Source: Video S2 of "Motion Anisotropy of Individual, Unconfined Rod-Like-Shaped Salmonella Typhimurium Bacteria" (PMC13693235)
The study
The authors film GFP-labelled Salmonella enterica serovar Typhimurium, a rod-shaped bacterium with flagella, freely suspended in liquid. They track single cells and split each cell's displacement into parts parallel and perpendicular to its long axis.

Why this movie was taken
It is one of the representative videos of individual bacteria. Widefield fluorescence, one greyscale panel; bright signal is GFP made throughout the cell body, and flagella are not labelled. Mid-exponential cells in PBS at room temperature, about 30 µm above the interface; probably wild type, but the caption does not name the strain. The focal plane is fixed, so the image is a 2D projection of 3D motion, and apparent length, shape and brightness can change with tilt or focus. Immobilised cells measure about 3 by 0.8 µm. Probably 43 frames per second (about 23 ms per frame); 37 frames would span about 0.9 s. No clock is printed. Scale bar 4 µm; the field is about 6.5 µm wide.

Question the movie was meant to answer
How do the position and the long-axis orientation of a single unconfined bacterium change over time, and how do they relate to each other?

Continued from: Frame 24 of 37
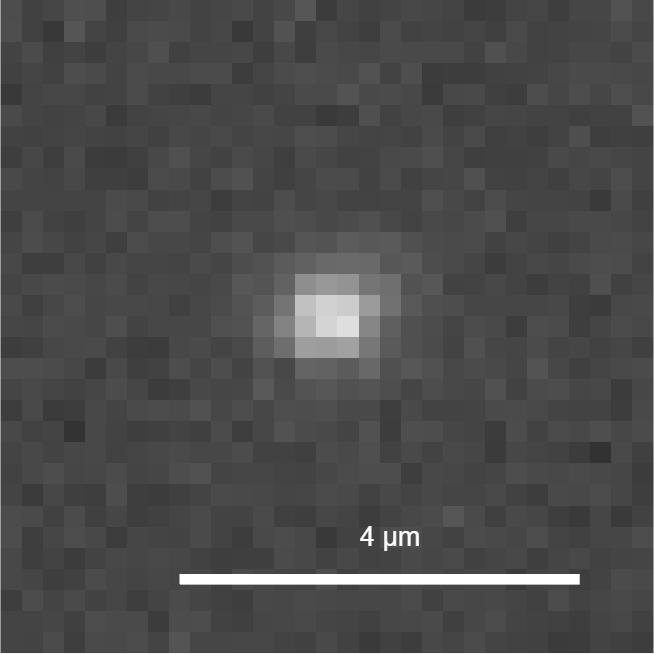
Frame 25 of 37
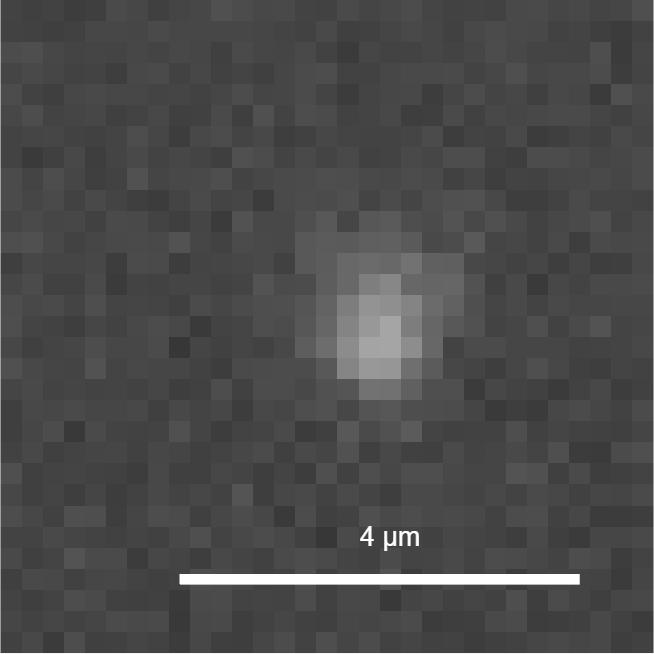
The Salmonella cell is leaving its near end-on pose and being carried sideways as it does so, so the slowed rocking of frames 23–24 did not settle into a stable orientation. Its GFP-filled body stretches from about 1 µm to a rod about 1.4 by 0.9 µm, and the peak signal above background falls by roughly 40%. That is more than this modest stretch should cause, and a dim, broad skirt now fans out from the upper end, so that end has probably tipped away from the focal plane. The bright part alone needs 10° of tilt or more; if the skirt is body, the turn is 20–40°, favouring flagellar torque as wobble or a tumble.

The centre shifts about 0.5 µm, near 22 µm/s and well beyond typical diffusion, mostly across the newly visible axis. Both ends of the bright part move the same way, and this is the third step running in a similar, slowly bending direction, which suggests translation, although pivoting about an out-of-focus end could contribute. Travel again does not follow the projected orientation.

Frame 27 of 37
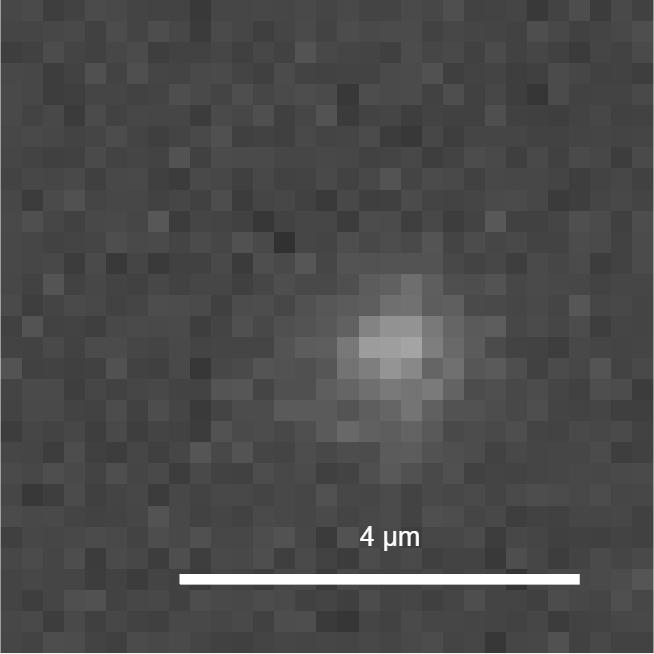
The Salmonella cell swings out toward the image plane and back almost end-on within about 46 ms, so it is still rocking, with little net travel. In frame 26 its GFP-filled body spreads into a dim rod about 2 by 1 µm, among the longest views so far. By frame 27 it is a compact spot about 1 µm across with a broad halo, and peak signal is nearly back to its frame 25 level. Each swing needs 20–30° or more in 3D for a 3 µm cell, more than passive rotation usually gives, so flagellar torque is probable, as wobble or tumbling. The rod's extra width suggests that defocus also dims it.

The upper end in frame 26 lies toward part of frame 25's skirt, which supports reading that skirt as cell body. A weak skirt below the spot in frame 27 may be the out-of-focus far end.

The centre moves only about 0.15 µm, then 0.2 µm, roughly equally along and across the frame 26 axis. Diffusion plus pivoting could explain shifts this small. The fast run of sideways steps has stopped at the same side of the track where the cell turned about 0.3 s earlier, near frame 14.

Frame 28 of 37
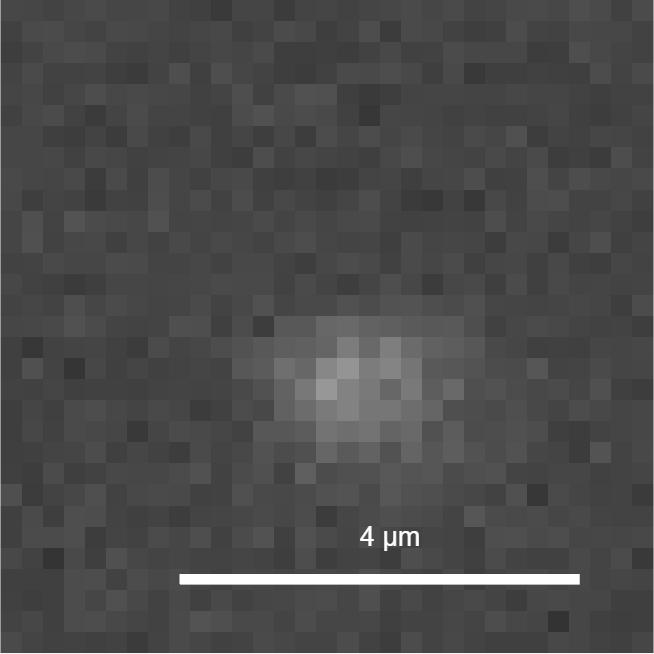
The Salmonella cell has probably moved away from the focal plane while staying steep, unlike the earlier swings that opened it into a narrow rod. Its GFP signal spreads in every direction, from a spot about 1 µm across to a diffuse patch with a core about 1.3 by 1.2 µm. Core brightness above background falls by about a sixth while total signal does not fall. A simple tilt should lengthen the body along one axis, so defocus fits better, although fast turning during the exposure could also smear it. Depth motion is where thrust along so upright a rod would show, but one frame cannot separate a run from drift or from one end swinging out of focus.

The signal's centre shifts about 0.5 µm, near 21 µm/s and well beyond typical diffusion. It moves toward the side of frame 27's weak skirt, so pivoting probably contributes, but the heading also bends the same way as on the first loop. No reliable long axis remains, and the step cannot be split into parts along and across the body.

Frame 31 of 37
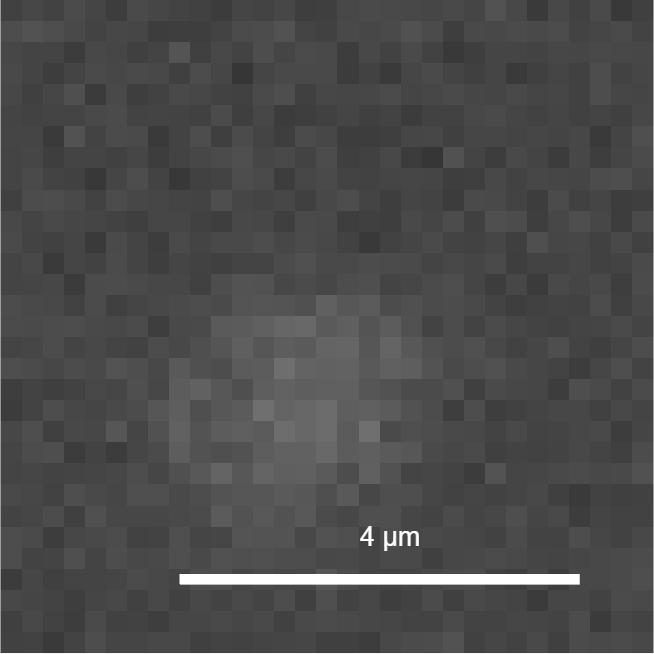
The Salmonella cell is probably moving out of the focal plane, which strengthens frame 28's defocus reading. Over about 70 ms its GFP spreads from a core about 1.3 µm across into a diffuse haze roughly 2.5 µm wide in every direction, and core brightness above background falls by about half. Bleaching would dim the cell without broadening it. The loss is uneven: most comes in the first and last intervals, with the core briefly holding at frame 30.

In frames 29 and 30 a brighter core keeps a dim one-sided skirt, probably the tilted rod's far end. The skirt changes side slightly, so rocking may continue, but no axis can be measured by frame 31.

The signal centre drifts about 0.7 µm in a fairly consistent direction, near 10 µm/s, partly because the skirt contributes more as the core fades. Thrust along a steep body would carry the cell in depth like this. The depth shift is uncalibrated and its sign unknown, however, so a run, drift and passive motion cannot be separated.

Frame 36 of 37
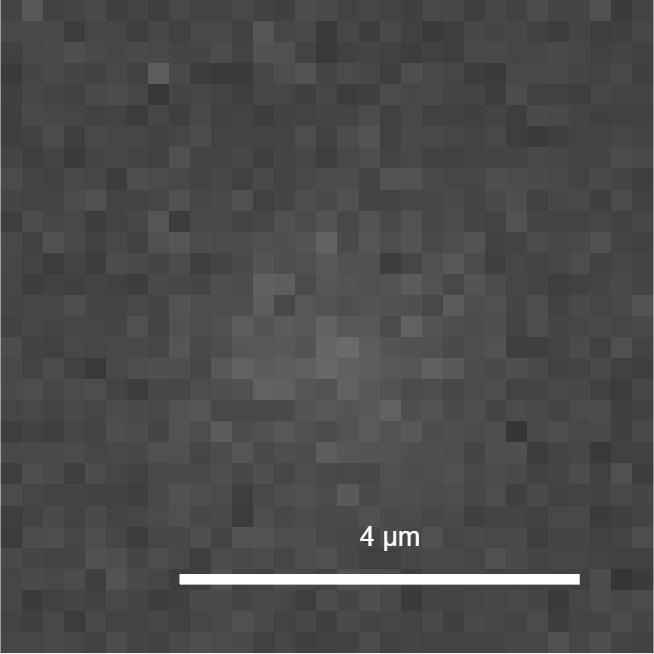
The Salmonella cell comes briefly back toward focus, then leaves again and nearly disappears into background. Over frames 32–33 its GFP haze tightens to a core about 1.3 µm across and core signal above background rises by roughly 40%; bleaching cannot do that. The core falls by about as much in one interval, by frame 34, into a haze about 2.5 µm wide, then fades more slowly. Frame 31's reading of a cell moving out of focus therefore described only part of an uneven, partly reversed path.

A small rocking of a steep rod shifts its end in depth by only a few tenths of a micrometre, so the rapid loss at frame 34 probably includes movement of the whole cell. A wobbling, helical swim could produce this back-and-forth, though tumbling, drift or larger swings remain possible.

The cell also turns again at the side of its track where it turned at frames 7 and 21. The signal's centre reverses after frame 33 and moves back about 0.9 µm by frame 36, near 14 µm/s and well beyond diffusion. So the looping, about 0.3 s per turn, has continued as the cell left focus. No long axis can be read, so travel cannot be compared with orientation here.

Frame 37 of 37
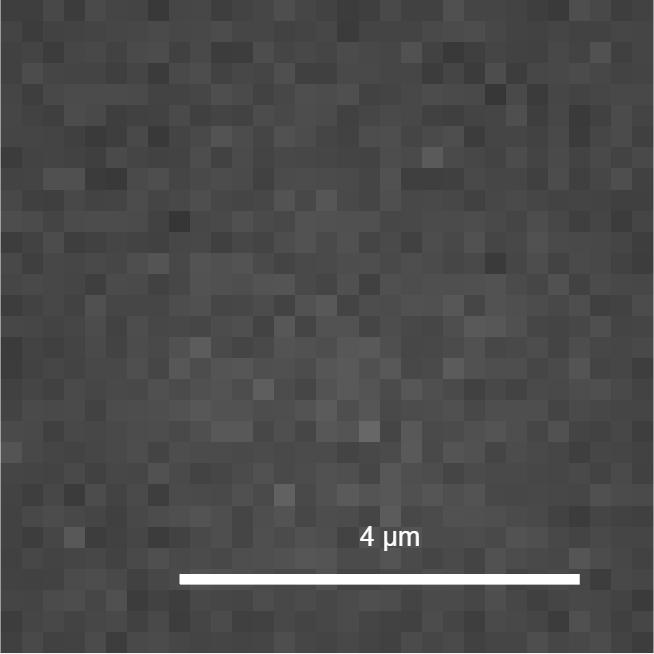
The Salmonella cell is now almost lost to the focal plane. Its GFP leaves only a slight, broad excess over background where frame 36's haze lay, fainter and more spread out. This one-frame difference is close to the noise, so the cell may be moving farther away or simply staying out of focus. Neither a centre nor a long axis can be read reliably, and a swimming step, wobble or tumble would go unseen.

Over the roughly 0.85 s filmed, two motions stand out. The rod rocked between compact and long views from frame to frame, by far more than passive rotation should give, which makes flagellar torque probable. Its centre meanwhile looped to the same side, about once every 0.3 s, as a helical swim seen nearly along its axis would. While the axis was readable, the cell shifted across its body about as much as along it, so travel did not follow the projected orientation. Tumbling may still have contributed, and depth motion is unmeasured, so a run along the steep axis could have been missed.

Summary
A Salmonella rod can swim by turning flagella whose bundle pushes the body while the body counter-rotates. With no useful inertia, its path reflects thrust, drag and Brownian kicks at each instant. Times assume 23 ms per frame. One GFP-filled cell became detectable at about 0.02 s (frame 2), and its short image suggests a steep rod. From about 0.2 to 0.6 s (frames 10–27) it repeatedly swung between compact, nearly end-on views and longer ones. Many swings were 20–45° per interval for a 3 µm cell, where passive rotation should usually give less than 10°, so flagellar torque is probable. Its centre meanwhile looped. Frames 10–21 (0.21–0.47 s) trace about three-quarters of a circle roughly 1 µm in radius, at near 19 µm/s, and a second, less regular loop in the same sense follows to frame 33 (0.74 s). Each takes about 0.3 s. That is well beyond diffusion, and a steady current would not loop. From frame 28 (0.63 s) the cell lost focus, partly recovered by frame 33, then nearly vanished by frame 37 (0.84 s). A wobbling, helical swim seen nearly along its axis fits best; tumbling and pivoting may contribute.

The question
The movie answers this partly. Projected orientation changed strongly within single 23 ms intervals, while position curved smoothly over about 13 frames, and the two were not aligned: over frames 10–28 the cell moved about as far across its visible axis as along it. Frames 16–17 and 19–20 show sideways travel best: the cell stayed rod-shaped, and at frame 20 it hardly turned. Elsewhere the body turns so far between views that the split depends on which frame's axis is used. The axis is unreliable in compact views such as frames 18, 24 and 27, and unreadable in frames 1 and 31–37. One cell in projection cannot rule out thrust along a steep body.

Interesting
First, the cell kept looping to one side, turning at the same edge of its track near frames 7, 21 and 33. I am fairly sure of the loops. That they are turns of a helix, driven by a bundle pushing off the body's axis, is a probable reading; repeated tumbles should not keep one sense and one period. Filming labelled flagella, and smooth-swimming *cheY* mutants, would show whether the bundle stays together throughout.

Second, the rocking was much faster than the loop. From frame 10 to 25 the projected axis seemed to turn in one sense, opposite to the loop, at about 45–50° per frame, or 6 Hz. Because the two ends look alike, about 130° per frame the other way (near 16 Hz) would look the same, and compact views recur every two or three frames. Body wobble sampled too slowly is likely: in a 250 frames-per-second movie from the same study, another moving cell at times went from compact to long and back in about 20 ms. Filming this behaviour at such rates, with paralysed *motA* mutants as the passive control, would settle the rate.

Third, the cell partly regained focus at frames 32–33 and lost it sharply at frame 34. Whole-cell depth movement is likely, perhaps part of a helix, but a large swing of the steep rod could contribute. Calibrated 3D tracking, by holography or multiplane imaging, would measure depth, true body angle and true cell length, and test for hidden axial runs.

